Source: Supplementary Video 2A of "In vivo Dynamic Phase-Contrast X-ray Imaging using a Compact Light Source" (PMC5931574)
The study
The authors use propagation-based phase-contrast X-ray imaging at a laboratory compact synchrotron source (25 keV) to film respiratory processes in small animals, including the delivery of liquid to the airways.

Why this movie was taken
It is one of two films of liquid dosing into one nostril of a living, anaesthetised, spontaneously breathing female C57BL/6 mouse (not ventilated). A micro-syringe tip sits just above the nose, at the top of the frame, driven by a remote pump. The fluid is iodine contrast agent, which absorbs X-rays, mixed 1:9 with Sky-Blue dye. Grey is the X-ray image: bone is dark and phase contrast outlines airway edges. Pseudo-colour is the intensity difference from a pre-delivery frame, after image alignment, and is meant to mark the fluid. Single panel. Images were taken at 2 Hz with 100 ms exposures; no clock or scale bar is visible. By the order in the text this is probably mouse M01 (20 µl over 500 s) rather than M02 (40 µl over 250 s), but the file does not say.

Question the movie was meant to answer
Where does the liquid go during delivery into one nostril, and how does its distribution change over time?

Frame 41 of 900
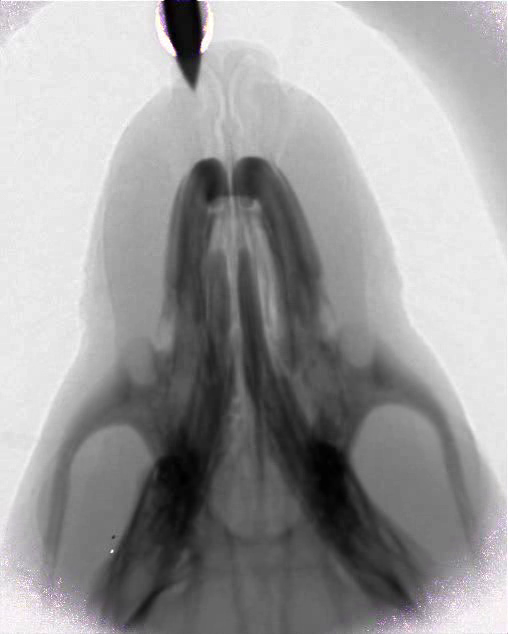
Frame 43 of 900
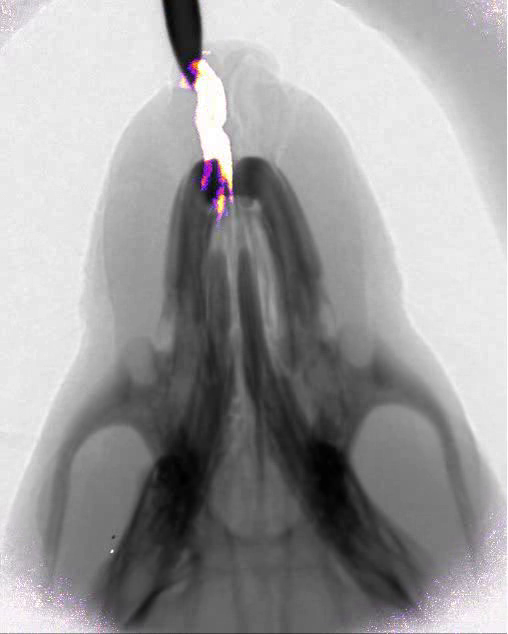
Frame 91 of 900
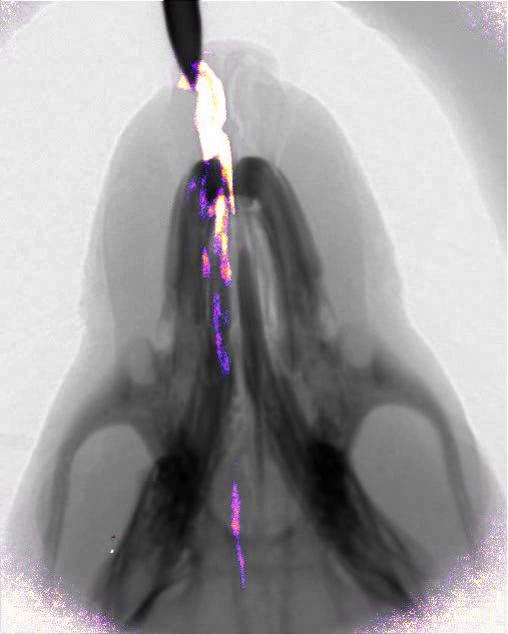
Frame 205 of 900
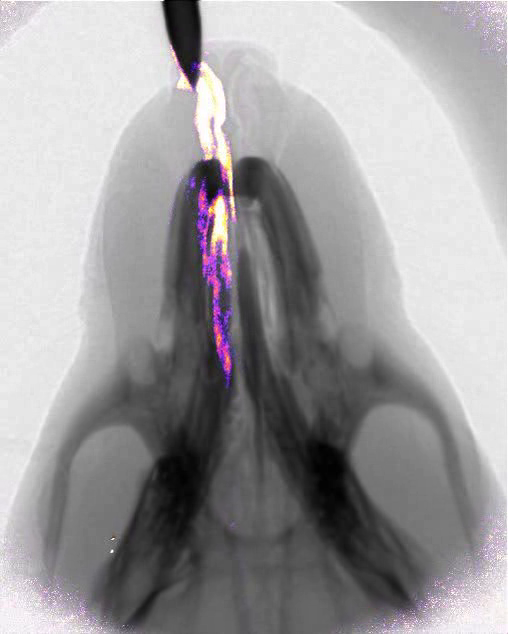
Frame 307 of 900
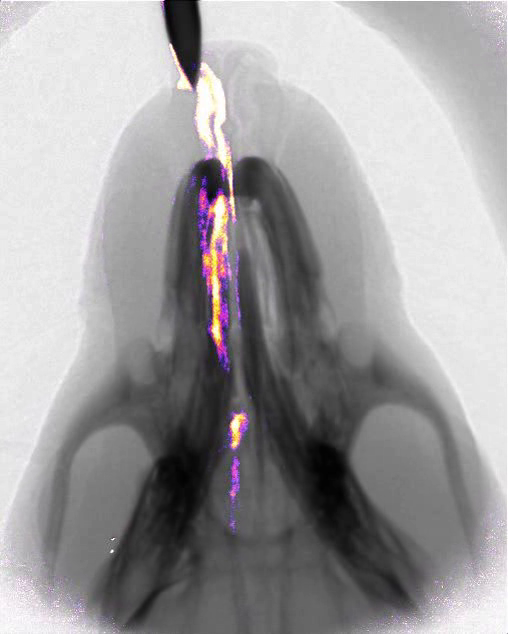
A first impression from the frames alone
Transient liquid plug bridges the rear tube and leaves both walls lined. My notes record lumen-wide signal at about frame 213, then two lined walls, a narrower band, and intermittent wall signal until about 233; the contact sheets skip the first of these frames. Full-width signal followed by two lined walls is expected for a plug passing through an air-filled tube and shedding film. If the tube is the trachea, slow nasal dosing reaches the lower airway as brief plugs, which matters for dose and safety. Direction and anatomy are unresolved.

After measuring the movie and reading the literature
Liquid plugs behind the nose can climb noseward
In two mice given liquid slowly into one nostril, some of the liquid briefly filled the air passage behind the nose as plugs, and in one clear case in one mouse (with a likely second case in the other) a plug climbed back up towards the nose instead of draining towards the lungs.

Three things could not be tested: what pushes the plugs (there is no breathing trace and 2 Hz is too slow), exactly which passage the tube is (no CT), and, outside one sequence, whether successive frames show the same plug.

An anaesthetised mouse dosed through one nostril must breathe through the passage the liquid drains along. The first reader's brief plug is real. In frame 213 of the first mouse, M01, the tube is filled wall to wall over its last 40 visible rows. Coverage is 0.88, against 0.19 in the next highest frame, zero before delivery and zero beside the tube. Bone moved by no more than 0.05 px. Lined walls follow, then a weaker band at 217, then intermittent wall signal until 233.

The suggested meaning needs correcting. The tube starts directly behind the rounded posterior nasal region, level with the zygomatic arches, so it is more likely nasopharynx than trachea. Nor does the event show liquid heading for the lung. The plug enters at the lower edge of the field, and by 219-223 a new pool has formed at the back of the nose. Against a noseward reading, the band at 217 lies below the signal at 215, posterior nasal signal is briefly high at 219, and alternate frames are missing. One event in M01 is suggestive only.

The second mouse, M02, has every frame decoded. Lumen-wide liquid appears in 24 of 201 frames, as 10 episodes, none before delivery; other thresholds give 10-14. Four episodes last one frame. Of the other six, three end nearer the nose and three nearer the throat. Several pairs differ greatly in signal, so they may not be one plug, and to-and-fro motion is therefore inferred. One of the ten is clear: over frames 193-201 a plug climbs from y 909 to 641, slowing, and wipes the tube behind it. Throat signal jumps from 1972 to 5745 at its arrival and stays at 5704-7293, while nasal signal does not fall. The set-up drawing shows the mouse head-high, so the climb is against gravity and needs a push; airflow is the likely one.

The paper describes only downward drainage, and its Figure 3 panels miss the plugs in both mice. Reflux of nasal doses out of mouse nostrils is already reported (PMC10625824). What remains new is the view inside the head, in two animals, with one unambiguous climb. Faster, breath-gated imaging with the larynx in view would decide the rest.

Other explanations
1. A plug travelling down towards the trachea in M01 (first reader's implication), about 0.2. For: earlier wall drainage goes down (frames 73-103), 3 of 6 directional M02 episodes go throatward, and alternate M01 frames are missing. Against: nothing visible between nose and tube in 201-211, later signal appears nearer the nose, no matching nasal loss.
2. M01 choanal pool supplied from the nose, independent of the plug, about 0.25. For: posterior nose 2964 at 219; the pool keeps growing to 223 after the plug has broken. Against: it first appears within the plug episode; M02 shows a plug carried to the same site without nasal loss.
3. Plug formed in place from wall film, then moved: compatible with the main reading and not separable at this frame rate; in M01 no film above threshold was in the visible tube before 213.
4. Cough, sneeze, swallow or gasp rather than tidal breathing, about 0.35 as driver. No physiology was recorded; the slow decelerating M02 climb is unlike a sneeze.
5. Displacement or registration artefact, below 0.02: bone within 0.05 px, flanking boxes zero.
6. Oesophagus, below 0.05: the tube continues from the posterior nasal airway, and the plugs have air-liquid menisci.

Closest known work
Nearest opened: PMC10625824 (keyword passages). Intranasal doses bubbled or refluxed out of the nostrils of isoflurane-anaesthetised B6 mice, not under ketamine/xylazine. Same: nasal dose coming back in anaesthetised mice. Differs: observed outside the nares. Left as new: direct sight, inside the head, of lumen-filling plugs and of one plug climbing to the posterior nose, during slow dosing under injected medetomidine/midazolam/fentanyl.
PMC6927518 (opened at keyword passages): same group's methods review; nasal fluid delivery described; no plugs in those passages.
PMC13144561 (opened, keyword search only): small nasal boluses mostly stay in the mouse head; no match for reflux, bubble or nasopharynx terms.
PMC3286442 (opened at keyword passages): effects of volume and anaesthesia on dosing; no plug dynamics in those passages.
PMC13178651 (not opened, abstract opening): gas-liquid transport of mucus by tidal airflow; related mechanism, different liquid and method.
PMC7615153 (not opened, abstract opening): theory of film-to-plug closure in airway tubes.
PMC6818804 (not opened, abstract opening): surfactant instillation in rat lungs.
Ref. 34 of the source (synchrotron nasal dosing) was not found in the searchable set; it may already contain this.

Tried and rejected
Colour-map inversion to absolute intensity: none of seven standard maps fitted (mean RGB error 51 or more), so budgets are colour saturation in arbitrary units; no volume is claimed.
Even main-movie frames could not be obtained.
Registration artefact tested and rejected.
Plug count tested at nine thresholds: 10 episodes at six middle and high settings, 11-14 at the lowest.
'Shuttling' as a directly seen result was withdrawn: no identifiable plug reverses in M02.
Trachea reading rejected on bone landmarks, without CT.
Sudden loss of pooled liquid between frames 763 and 765 is a separate event, not pursued.
Breathing rate is not recoverable at 2 Hz.
Searches returned nothing closer than external nasal reflux.

